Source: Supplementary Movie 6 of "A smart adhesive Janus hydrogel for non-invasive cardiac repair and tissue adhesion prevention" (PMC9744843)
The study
The authors make adhesive hydrogels meant as patches for the infarcted heart and test them with cultured heart muscle cells and in rats. Three versions are compared: CPA (aldehyde cellulose, polyethylenimine, acrylic acid), CPAM (the same plus MASEP, an ionic additive) and CPAMC (the same plus MASEP and caffeic acid).

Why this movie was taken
It belongs to the cell culture tests of the gels. Primary cardiomyocytes from 2-day-old Sprague-Dawley rats were grown on the gels for 7 days, then loaded with the calcium dye Fluo-4 AM (green, brighter when calcium rises) and filmed under a fluorescence microscope, without external electrical stimulation. The gels probably appear one after another, not side by side; the last clip is labelled CPAMC, but the first frame carries no label, so its gel is unsure. No clock or scale bar is visible in the first and last frames, and the frame interval is not stated.

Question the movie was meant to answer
Does calcium in the cardiomyocytes change over time on each gel, and how do strength, frequency and timing between cells compare?

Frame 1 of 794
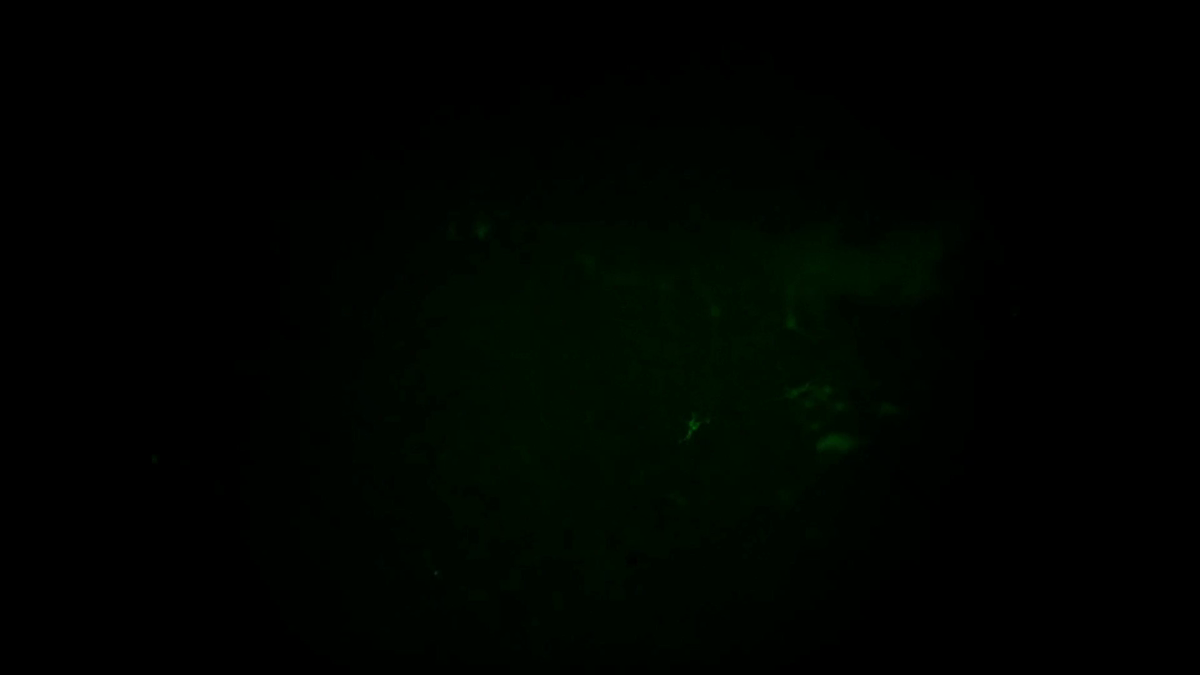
Neonatal rat cardiomyocytes, after a week on a hydrogel, are being tested for whether they still cycle calcium on their own and whether neighbours do so together. In such cells, spontaneous depolarisation opens L-type calcium channels. The entering calcium triggers further release through ryanodine receptors, to a degree that varies because the sarcoplasmic reticulum is still immature, and the rise drives contraction. SERCA and the sodium-calcium exchanger then clear it. Gap junctions pass the depolarisation from cell to cell, so a well-coupled layer should flash nearly in unison, while isolated cells keep their own rhythm. With no external pacing, any rhythm must come from the cells, and the comparison asks whether the gel's chemistry alters it.

At this instant most of the field gives almost no Fluo-4 signal, so cytosolic calcium is probably near its resting level, or few loaded cells are present. The exceptions are one small branched cell, a loose cluster of brighter bodies nearby and a diffuse glow that is probably cells or dye-stained gel out of focus. No continuous, connected sheet is evident. A single frame cannot separate a resting phase from sparse or poorly loaded cells, nor a transient from constantly high calcium in a damaged cell. The gel here is unlabelled.

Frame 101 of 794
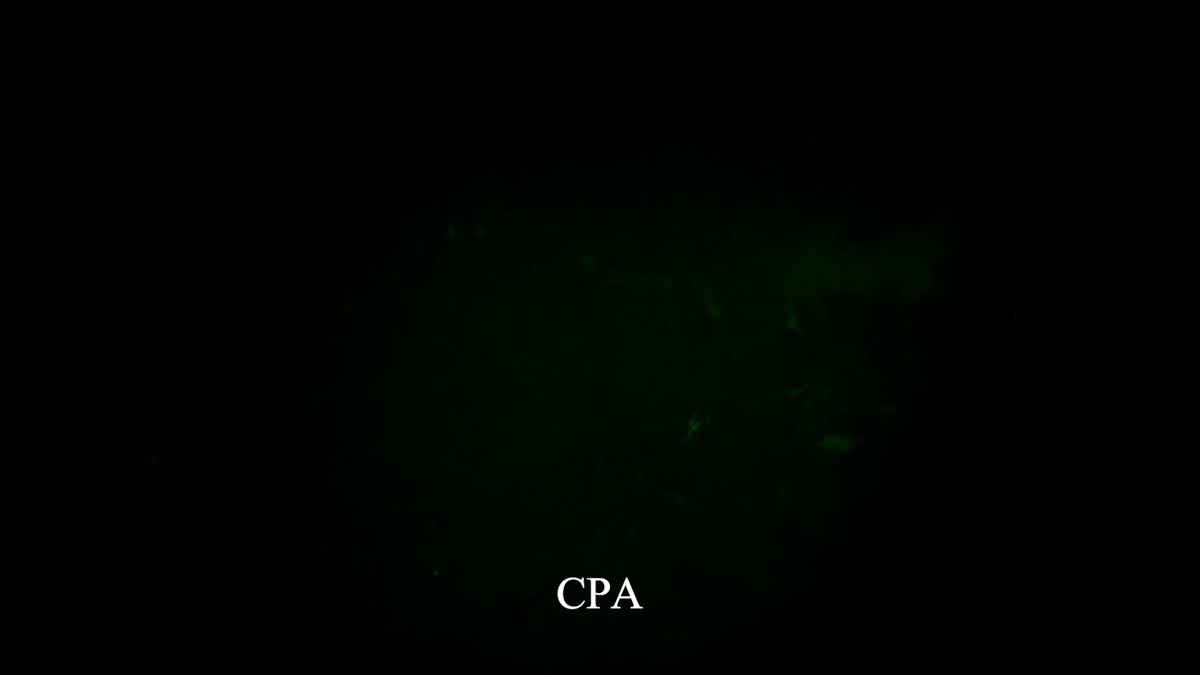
Calcium in the cardiomyocytes on CPA is cycling without pacing, but in small groups that do not share one beat. The branched cell dims until it almost vanishes by mid-interval, then brightens again in place. That recovery argues against bleaching or the permanently high calcium of a damaged cell, and fits release followed by clearance through SERCA and the sodium-calcium exchanger. The label and unchanged cell positions show the first frame was also CPA.

The nearby cluster and the oval body beside it fade and then rise again together, so they are probably coupled or share a pacemaker cell. They brighten while the branched cell is still dark; it follows later, as the cluster is already fading. This lag suggests weak or absent gap-junction coupling across the largely signal-free gap, with independent pacemaking the simplest guess, though slow conduction remains possible. The diffuse glow barely changes, so it is probably mostly background. Rates cannot be given without the frame interval.

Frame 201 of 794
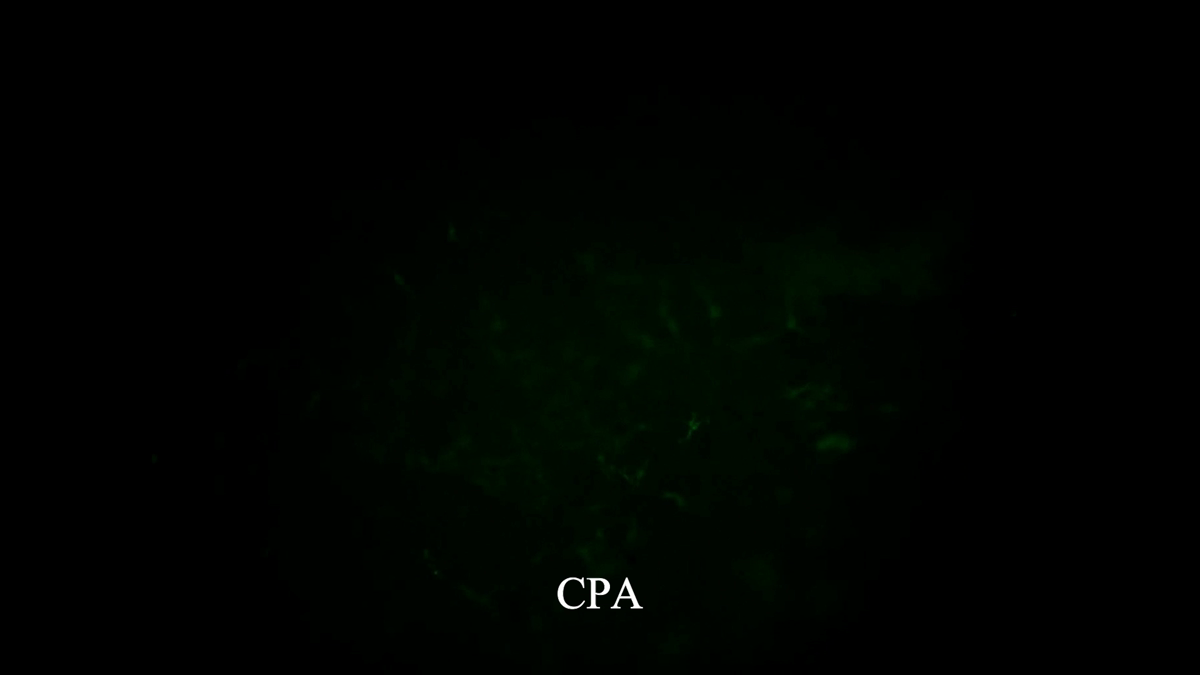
A large, previously quiet population of cardiomyocytes on CPA now raises its calcium together, so I correct my earlier picture: the "signal-free gap" holds many loaded cells that were resting. Cells in the centre and toward the left appear first, within two frames, and reach their peak over roughly the next ten. Cells lower in the field are still dark at that moment and rise about 6 to 14 frames later. This order fits excitation conducted slowly through gap junctions from the centre and left into the lower field, although separate pacemakers firing in sequence are possible. The branched cell and the diffuse glow do not brighten with them, which argues against a lamp or exposure change.

The coupling still does not span the culture. The cluster fires its second visible beat, about 65 frames after its first, and peaks before this population rises. A curved cell at the population's edge peaks roughly 20 frames after it, as the others dim. The population then fades only partly and holds a plateau well above its resting level. Individual cells brighten again there at different times, with no shared dip between beats. That fits slow clearance by SERCA and the sodium-calcium exchanger combined with unsynchronised local release. The signal stays weak, though dye loading and focus also affect it.

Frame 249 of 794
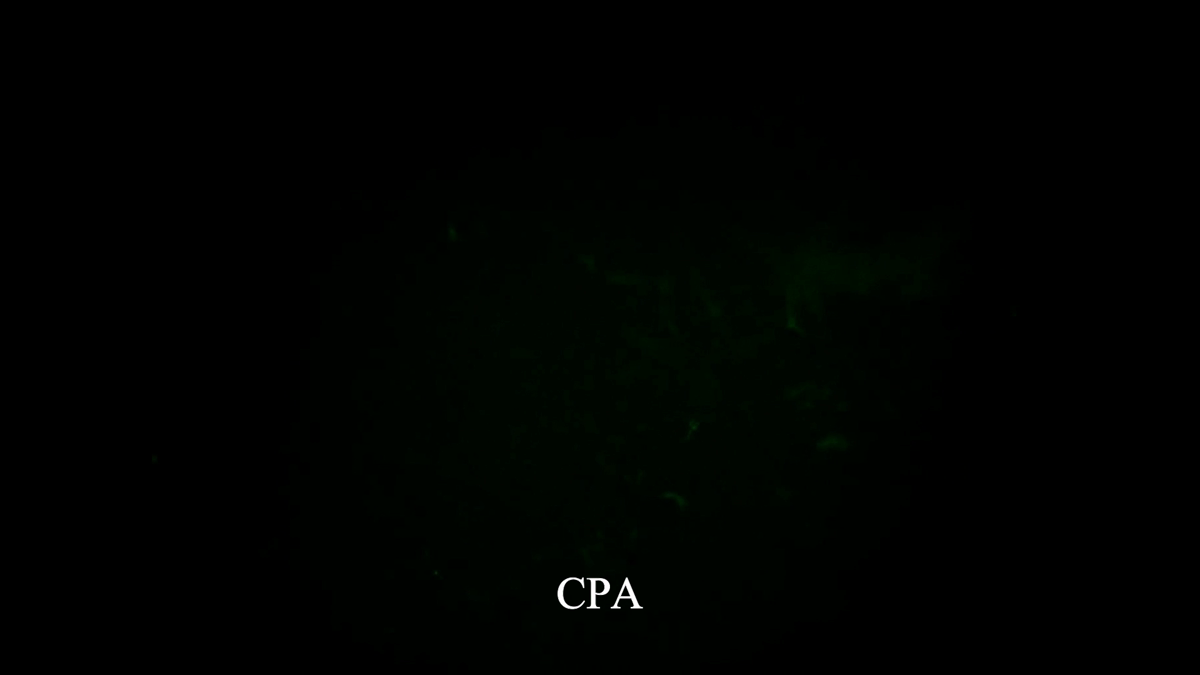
Most of the cardiomyocytes on CPA now bring calcium back down, ending the raised state that began before the last note. For the first half of the interval the population holds its signal with only small fluctuations. It then fades over a few sampled steps until most cells are nearly invisible. This shows that the cells can still clear calcium, probably through SERCA and the sodium-calcium exchanger, and makes lasting overload unlikely. No shared dip interrupts the plateau, so one prolonged raised state, perhaps kept up by unsynchronised local release, is likelier than a train of shared beats.

The cluster is strongest during the plateau and declines with the population, so their timing overlaps more than I implied earlier. That may mean intermittent coupling, or just coincidence. The branched cell fades slightly later, and the curved cell at the population's edge stays bright while its neighbours go dark. This argues against general bleaching or lamp dimming, and suggests that the curved cell is poorly coupled, slow to clear calcium, or not a beating myocyte.

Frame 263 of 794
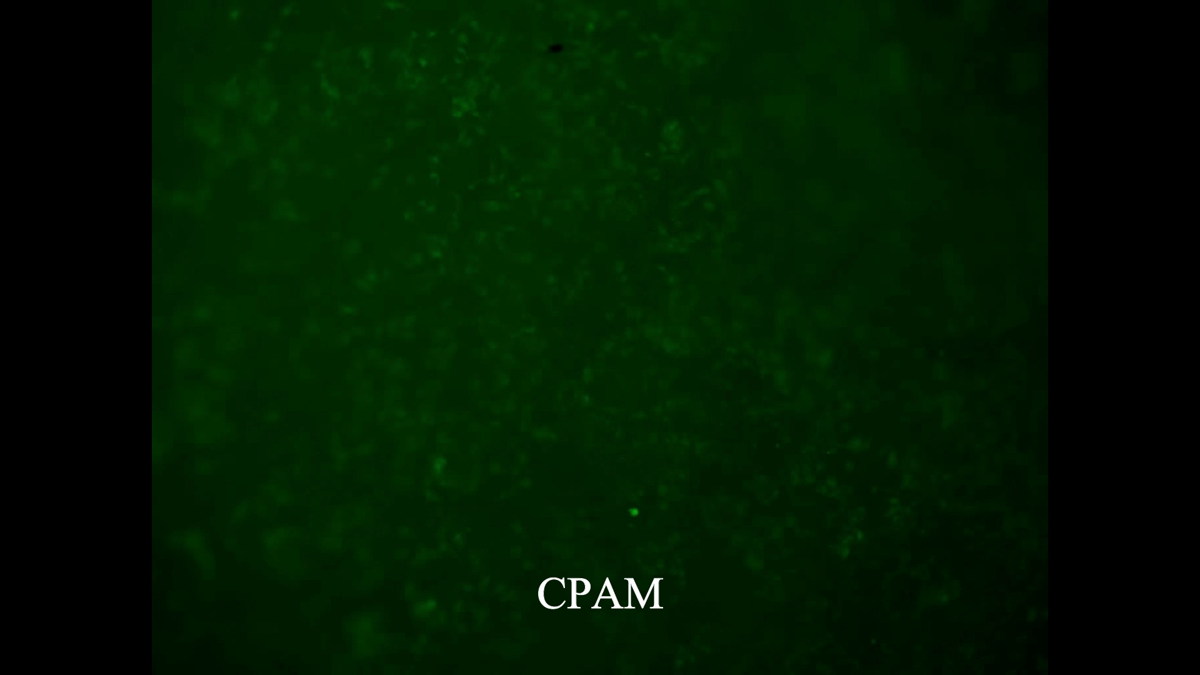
The culture has changed: these are different cardiomyocytes, now on CPAM, and they fire a calcium transient together soon after the clip begins. At first most rest near baseline, with only scattered cells standing out. A faint rise then appears in the centre and lower right, and within the next sampled step many cells brighten across the field, most clearly in the upper middle. This slightly staggered onset could be a conducted wave, but the sampling is too coarse to trace a path. The rise fits a depolarisation shared through gap junctions, triggering calcium entry and ryanodine-receptor release.

The compact bright body low in the field stays nearly constant, as does the surrounding haze, so a lamp change is unlikely; that body is probably a dead or rounded cell, or debris. The responding population is larger and denser than on CPA, suggesting wider coupling. The brighter haze may be dye held in the gel, autofluorescence or exposure, so resting calcium cannot be compared between gels. One upstroke gives no rate.

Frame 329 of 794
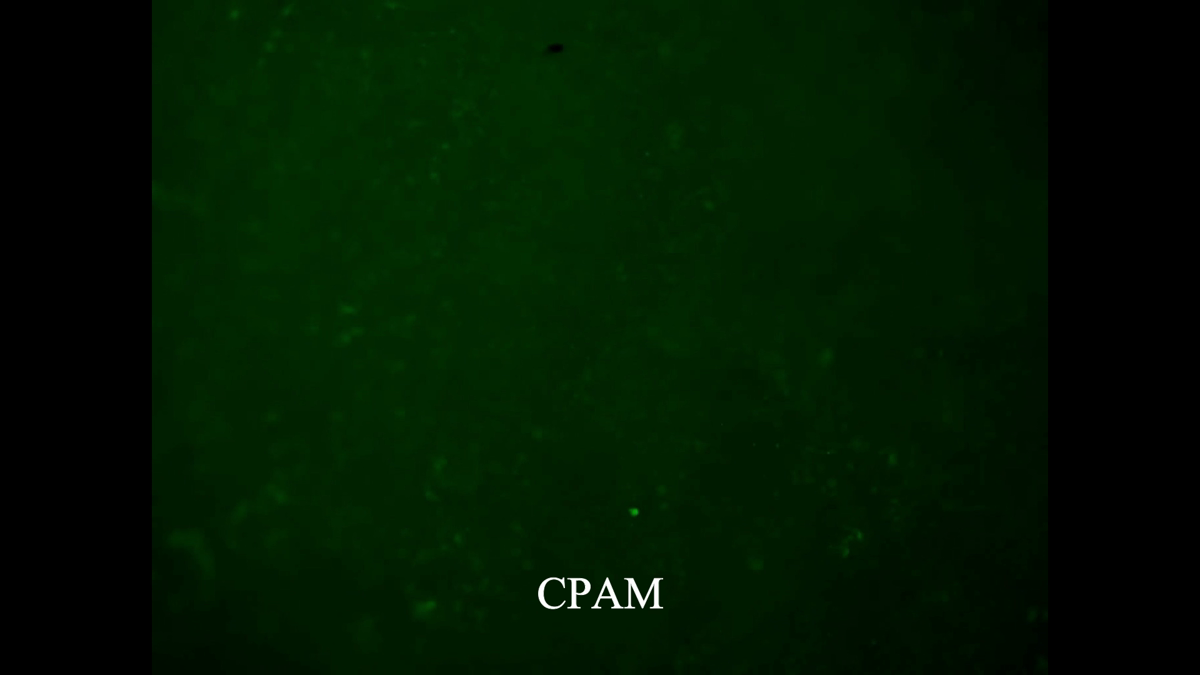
The cardiomyocytes on CPAM complete one shared calcium transient and fire a second that does not reach the whole layer. Right-hand, central and upper-middle cells dim together, brighten again over roughly six frames before calcium has fully fallen, then fade to near-baseline. The first rise took only about two to four frames and both declines take longer, as expected if release is quick and SERCA and the sodium-calcium exchanger clear calcium more slowly. The second upstroke follows the first by about 26 frames and is weaker, which fits a beat that arrives before the cells have fully recovered.

The upper left cells and the blurred cells toward the left edge barely respond to it. Excitation probably failed to enter that region, because its cells were still refractory or joined by weak gap junctions. Some left-sided cells instead show a small, late rise about 20 frames afterwards. A small group left of centre is later still, brightest roughly 30 frames after the second upstroke, and stays visible at the end, probably from delayed activation, slow clearance or its own pacemaker. Coupling is therefore broad across the right and centre but incomplete toward the left. The compact body and the haze stay nearly steady, arguing against lamp changes.

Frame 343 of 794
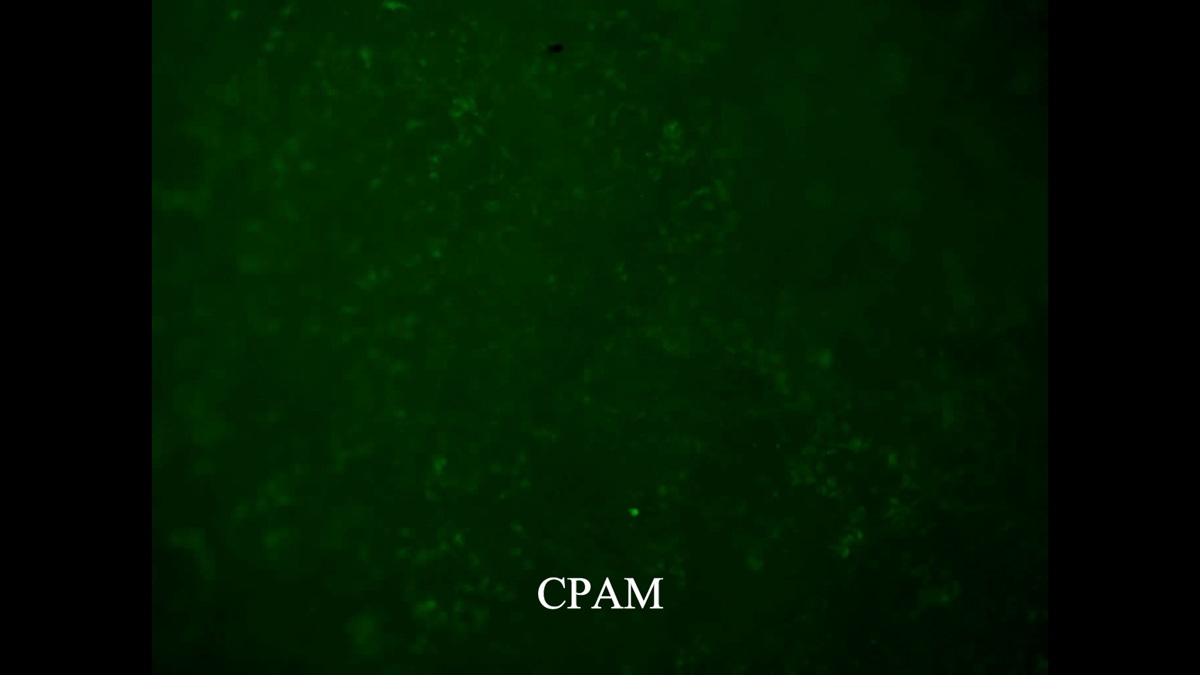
The cardiomyocytes on CPAM fire a third shared calcium transient, and this one shows a regional order. Cells in the centre and lower field rise first from near-baseline, while the upper left stays dark. A few frames later the upper and upper-left cells brighten nearly together. By the end the centre has largely faded, while many upper cells and the lower-right group remain visible. The first transient also began in the centre and lower right before reaching the upper field, so a repeated conducted wave is now more likely. The pause, then the joint upper response, suggests depolarisation delayed at a weakly coupled boundary, though a separate pacemaker with similar timing is possible.

The small left-of-centre group dims as its neighbours rise. It can therefore clear calcium, and its phase differs from theirs, probably through late activation or its own rhythm. The compact body stays steady throughout, so a lamp change cannot explain this staggered pattern.

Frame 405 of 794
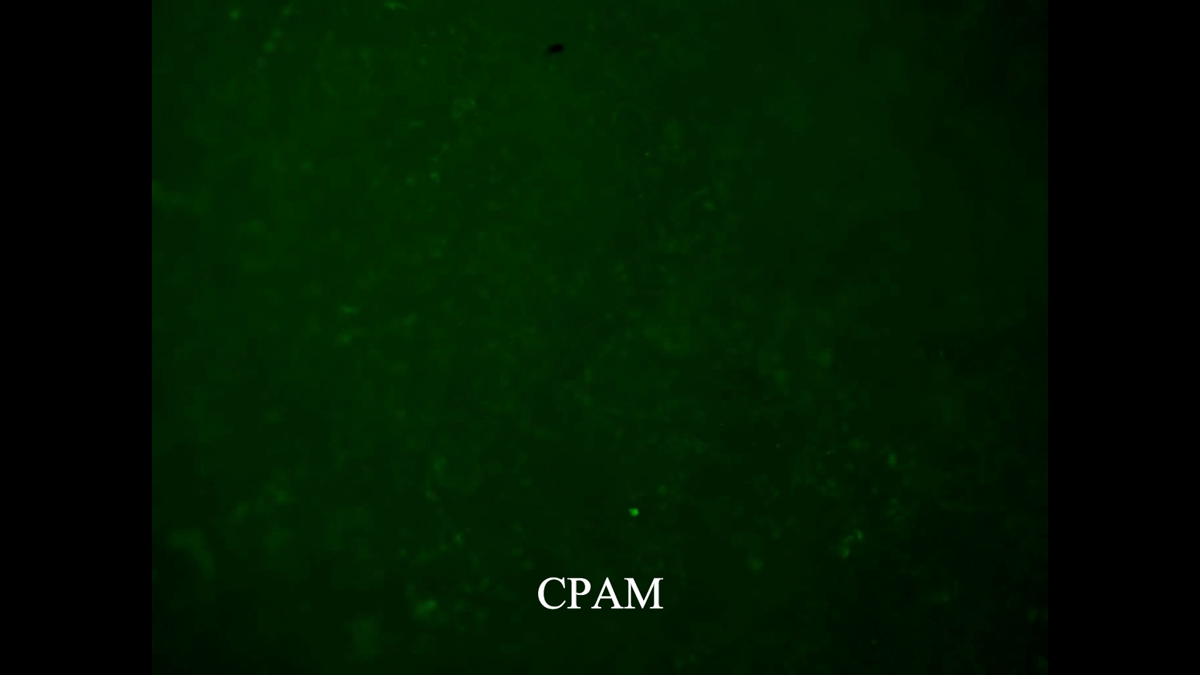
The cardiomyocytes on CPAM fire a fourth calcium transient before clearing the third, then bring calcium close to baseline. Right-hand and lower right cells brighten first, the centre within about two frames and the upper middle a few frames later, so the conducted route suggested before is seen again. The following decline takes several sampled steps and goes deeper, as it did after the second transient.

The upper left answers only weakly and slowly. It fired fully in the first and third transients but scarcely in the second and fourth, so that region follows roughly every other beat, a 2:1 response. A long refractory period or weak gap-junction coupling at its border could stop each early beat. Alternating calcium release from an immature sarcoplasmic reticulum could look the same, and Fluo-4 alone cannot separate them.

The small left-of-centre group again brightens as the population fades, about 30 frames after this upstroke as after the second, and remains visible at the end. This constant lag, on every other beat, makes a wholly independent rhythm less likely and favours late activation or slow calcium release in those cells. The compact body stays bright, so bleaching does not explain the population's decline.

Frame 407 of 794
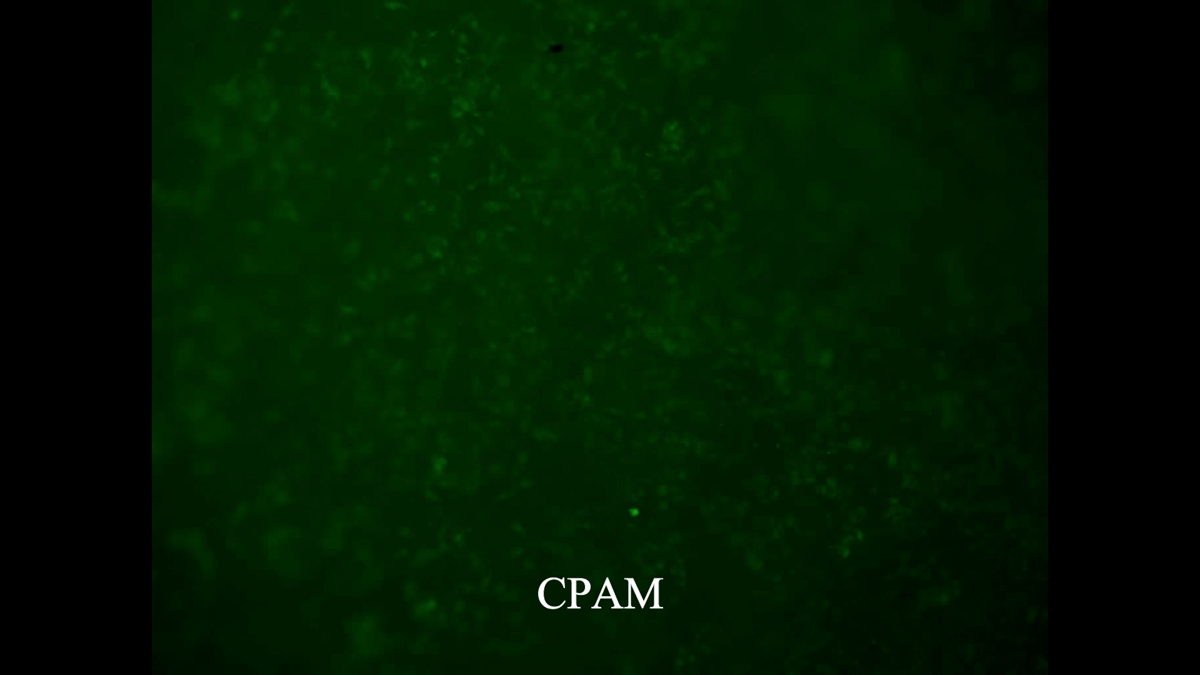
The cardiomyocytes on CPAM fire a fifth shared calcium transient from near-baseline, and this time it fills the layer. Central and lower right cells are just beginning to rise at the start, and two frames later cells across the upper left, centre and lower right are distinct, including blurred, probably out-of-focus cells toward the left edge. This fast, wide rise fits an action potential spread by gap junctions, with L-type entry triggering ryanodine-receptor release almost together. The upper left still comes last but now within about two frames, compared with four to six in the third transient, so conduction there probably varies with how far the cells have recovered.

The small left-of-centre group was already raised and barely changes, so it is still out of phase with its neighbours. The steady compact body argues against a lamp change.

The five upstrokes are about 26, 44, 34 and 40 frames apart. The first, third and fifth, which include the upper left fully, are about 70 to 72 frames apart, which strengthens the idea that this region follows every other beat.

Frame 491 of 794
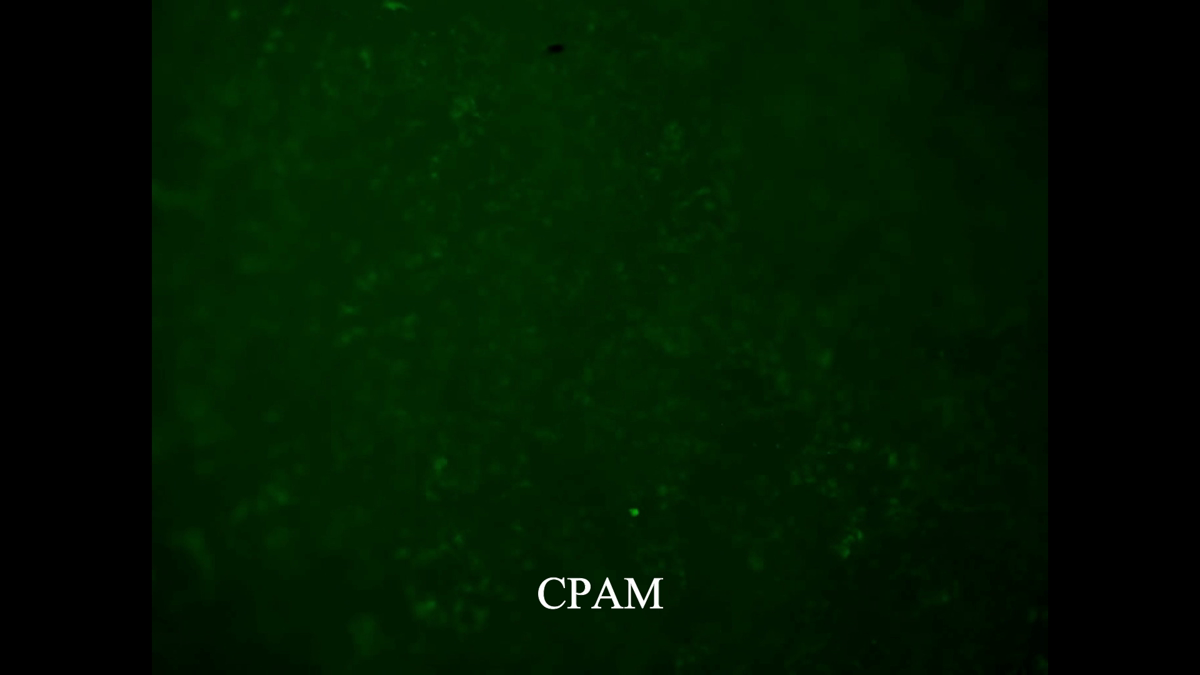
The cardiomyocytes on CPAM clear most of the fifth transient, then lose much of their common timing. Calcium falls over several sampled steps, as expected if SERCA and the sodium-calcium exchanger clear it. A small, gradual rise follows in some right-hand, central and upper-middle cells, about 35 to 40 frames after the fifth upstroke. A clearer sixth response then comes about 48 frames after it, first in central and right-hand cells and a few frames later in the upper field, weaker and less complete than the fifth. A further small rise, mainly lower right and central, follows before the end. Many cells therefore take part in one of these rises and not another, and average calcium stays well above baseline between them. Several pacemaking sites, or excitation that meets patches still recovering, would explain this.

The upper left joins the sixth response only partly, and the blurred cells toward the left edge barely recover. Excitation may not have reached them fully, or their immature sarcoplasmic reticulum may have released less.

The small left-of-centre group dims with the falling population, begins to recover during the sixth response and is clearest roughly 28 frames after it. This third repeat of almost the same lag further favours delayed activation or slower calcium handling over an independent rhythm. The steady compact body makes bleaching an unlikely cause of the weaker response.

